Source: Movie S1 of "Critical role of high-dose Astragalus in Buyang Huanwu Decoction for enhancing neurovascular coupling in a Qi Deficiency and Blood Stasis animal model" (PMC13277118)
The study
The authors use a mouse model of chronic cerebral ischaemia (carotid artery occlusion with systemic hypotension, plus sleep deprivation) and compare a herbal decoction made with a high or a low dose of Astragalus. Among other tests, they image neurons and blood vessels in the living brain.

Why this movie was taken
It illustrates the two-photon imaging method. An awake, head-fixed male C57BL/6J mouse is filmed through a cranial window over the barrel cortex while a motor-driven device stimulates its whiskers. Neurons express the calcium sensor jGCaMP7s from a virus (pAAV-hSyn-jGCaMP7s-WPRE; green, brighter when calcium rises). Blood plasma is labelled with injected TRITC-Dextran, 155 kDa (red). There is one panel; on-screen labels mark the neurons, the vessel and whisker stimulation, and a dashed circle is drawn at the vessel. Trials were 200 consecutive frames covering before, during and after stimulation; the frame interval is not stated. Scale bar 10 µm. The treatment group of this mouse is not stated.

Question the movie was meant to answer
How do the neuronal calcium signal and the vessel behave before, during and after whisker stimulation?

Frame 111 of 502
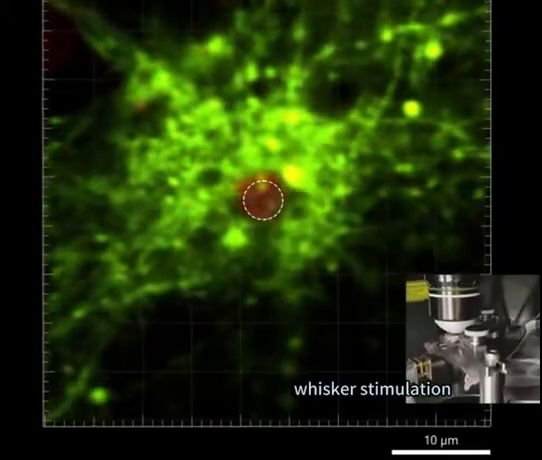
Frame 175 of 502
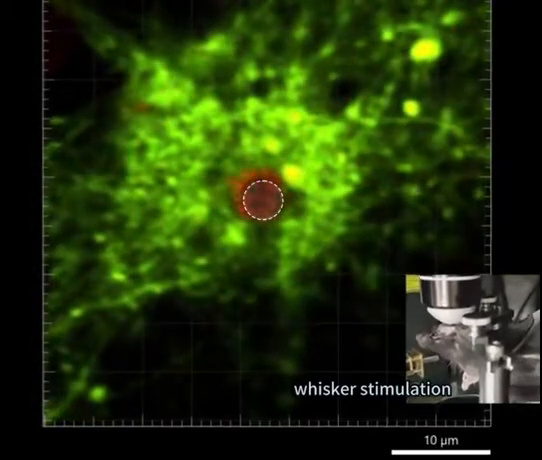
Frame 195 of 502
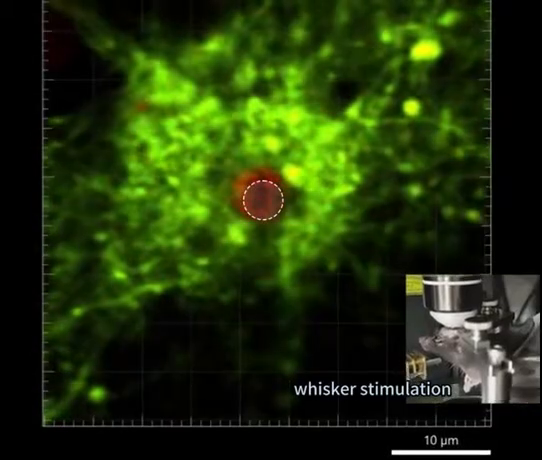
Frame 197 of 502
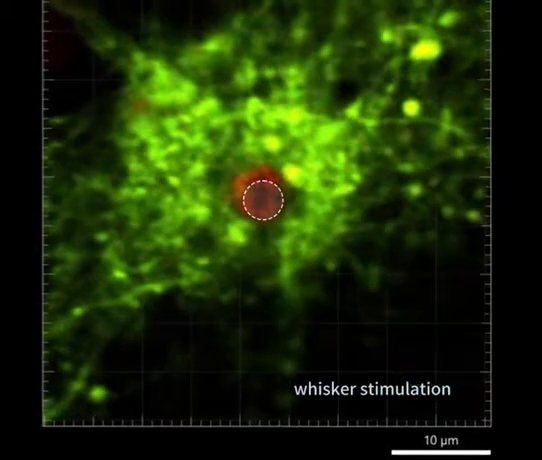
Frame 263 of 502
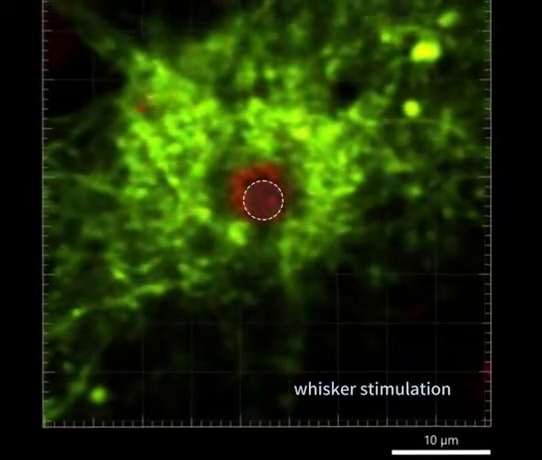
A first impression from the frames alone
Vessel profile roughly doubles in width without pushing the surrounding neurites outward. Seen: the dextran profile grows steadily from about 4.5 µm to about 9 by 10 µm with no lasting plateau. Neurites and spots beside it fade where they lie and do not move outward. Known: whisker-evoked dilation is usually several to about 20 percent, and a truly expanding lumen displaces tissue. Inference: much of the apparent dilation is probably a slanted or flaring vessel sliding through the focal plane. If so, diameters measured this way would overstate neurovascular coupling. If the widening is real, it would be an extreme dilation taken up by tissue compression or loss of perivascular space.

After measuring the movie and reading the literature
Movie's vessel dilation is probably a focus shift
In one film of one vessel, offered as showing a brain vessel widening when whiskers are touched, the vessel outline grows about 1.8-fold, but the surrounding nerve fibres are not pushed away on all sides and the whole field is gradually replaced, so the film most likely slides through depth rather than showing a real dilation.

No z record, sham trial or second movie exists here, so the cause is inferred from one vessel in one movie.

When an arteriole truly dilates, the tissue around it has to give way. In awake mice, neurites around penetrating arterioles move outward by 20-80% of the wall's movement (PMC7441569). Movie S1 is presented as whisker-evoked dilation, so the neurites beside the vessel are a built-in test.

The widening is real in the pixels. The dextran profile grows from about 5.3 to 9.6 µm equivalent diameter, 1.8-fold. It begins slightly before the stimulation label, is faster after about frame 195, and never falls back by more than 0.06 µm. The trial was said to include an "after" period, but no recovery is seen.

The neurites are not pushed away on all sides. Between frames 200 and 426, 12 of 43 non-overlapping patches moved outward by at least half the shift an in-plane expansion predicts, and 23 of 43 moved inward. When that expansion was added artificially, 30 of 42 passed. The tissue does not stand still: right-hand quadrants move outward and left-hand ones inward, so the field shifts slightly to the right as a whole rather than spreading. A weak outward push, near one fifth of the wall's movement, is only just excluded close to the vessel.

What does change is the whole picture. Neuropil texture loses correlation about as much 15-23 µm away as beside the vessel. The change is one-way, and ordering images by similarity alone reproduces movie order. Neurites across the field sharpen and fade at different times. The green-free hole enlarges with the lumen; a narrowing gap accounts for at most about 0.8 µm of radius. Mean green brightness also rises slowly, which activity could contribute to, but calcium cannot enlarge the dextran profile.

The simplest account is that the focal plane slides through several microns of tissue along a slanted, flaring or branching vessel (inference, about 85%). Drift and a played z-series cannot be told apart. A smaller real dilation could lie underneath.

The paper reads the movie as a synchronous increase in diameter and uses its frames in Fig. 4B. A word search found no check on axial movement. Its group results come from other vessels and are not tested here; this movie does not show they are wrong. Axial shift is well known (PMC7318612), and repeated z-stacks exclude it (PMC6971292). This is a likely artefact of a known kind, useful as a caution. Acquisition metadata or a z-stack of this vessel would settle it.

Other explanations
1. True dilation pushing tissue in the plane. For: authors' reading; 12/43 patches outward by half the prediction; faster growth after about frame 195. Against: injected control 30/42, left and right quadrants move the same way, whole-field replacement, no recovery, about 80% size against the paper's sham mean of 36.9%. About 4% as the main cause. 
2. True dilation absorbed by perivascular space. For: the red-green gap narrows by about 0.8 µm late. Against: the red radius itself grows about 2 µm and the green-free hole grows too; does not explain far-field replacement. About 4%. 
3. Mixed: a modest real dilation plus axial shift, or dilation that itself moves tissue axially. Not separable without a z record. As a minor component 20-30%; as the main cause about 5%. 
4. Display scaling or thresholding. For: mean red and green levels rise late, all three red regions grow. Against: thresholds 0.9 and 1.2 agree throughout and 1.6 agrees late, and green structures at the edge are replaced. About 2% as the main cause. 
5. Neuronal activity alone changes the pattern. For: mean green does rise over the movie, left field 53 to 91, right 72 to 106 grey levels, and active axons can light up. Against: the rise is slow and one-way, fast fluctuation is only 1-2% SD, the pattern never returns; and calcium cannot enlarge the dextran profile. Unlikely alone. 
6. Compression or the static grid hides motion. Limits small shifts; the injected control was added after compression, so it does not test this. Long baselines spanning several refreshes, and patches that do move several px, argue against it.

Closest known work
Nearest: PMC6971292 (opened): repeated z-stacks during whisker-pad stimulation, used to compensate focus drift and to show a diameter change was not z drift; sphincters dilate 33.8%. Same concern; it is the control missing here. 
PMC7441569 (opened): awake mice, arteriole and labelled neurites imaged together; tissue moves outward by 20-80% of wall movement (21 vessels, 7 mice). Same geometry; here 1 vessel without a general outward movement. 
PMC7318612 (opened): axial shifts of several microns in awake head-fixed mice alter brightness of small structures. Same artefact class, applied to boutons rather than vessel diameter. 
PMC12886521 (opened): whisker-evoked penetrating-arteriole dilation in cross-section; no amplitude taken. PMC8270975 (opened, search words gave no match). PMC12634987 (search abstract only). 
Left as new: only that this particular published movie shows the signs of an axial shift; no principle or biology is new. A search found no published comment of this kind.

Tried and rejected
First script failed on an import. Automatic detection of the dashed circle failed; its position was read from the sheet. Threshold 1.6 was unstable before about frame 300 because the filled circle breaks the mask. Three of six kymographs were uninformative. Template tracking of the yellow spot is not trusted after it vanished. Green-hole radius before about frame 190 is limited by the circle and not used. The first displacement run included patches overlapping the circle, so it was repeated masked, with long baselines, then counted in non-overlapping patches and by quadrant. That last test showed the near-zero median comes partly from a common rightward shift that cancels, not from tissue standing still; the claim was narrowed. The small upper-left red spot is too noisy to use. Image-change counts of 216-244 do not prove 200 source images.

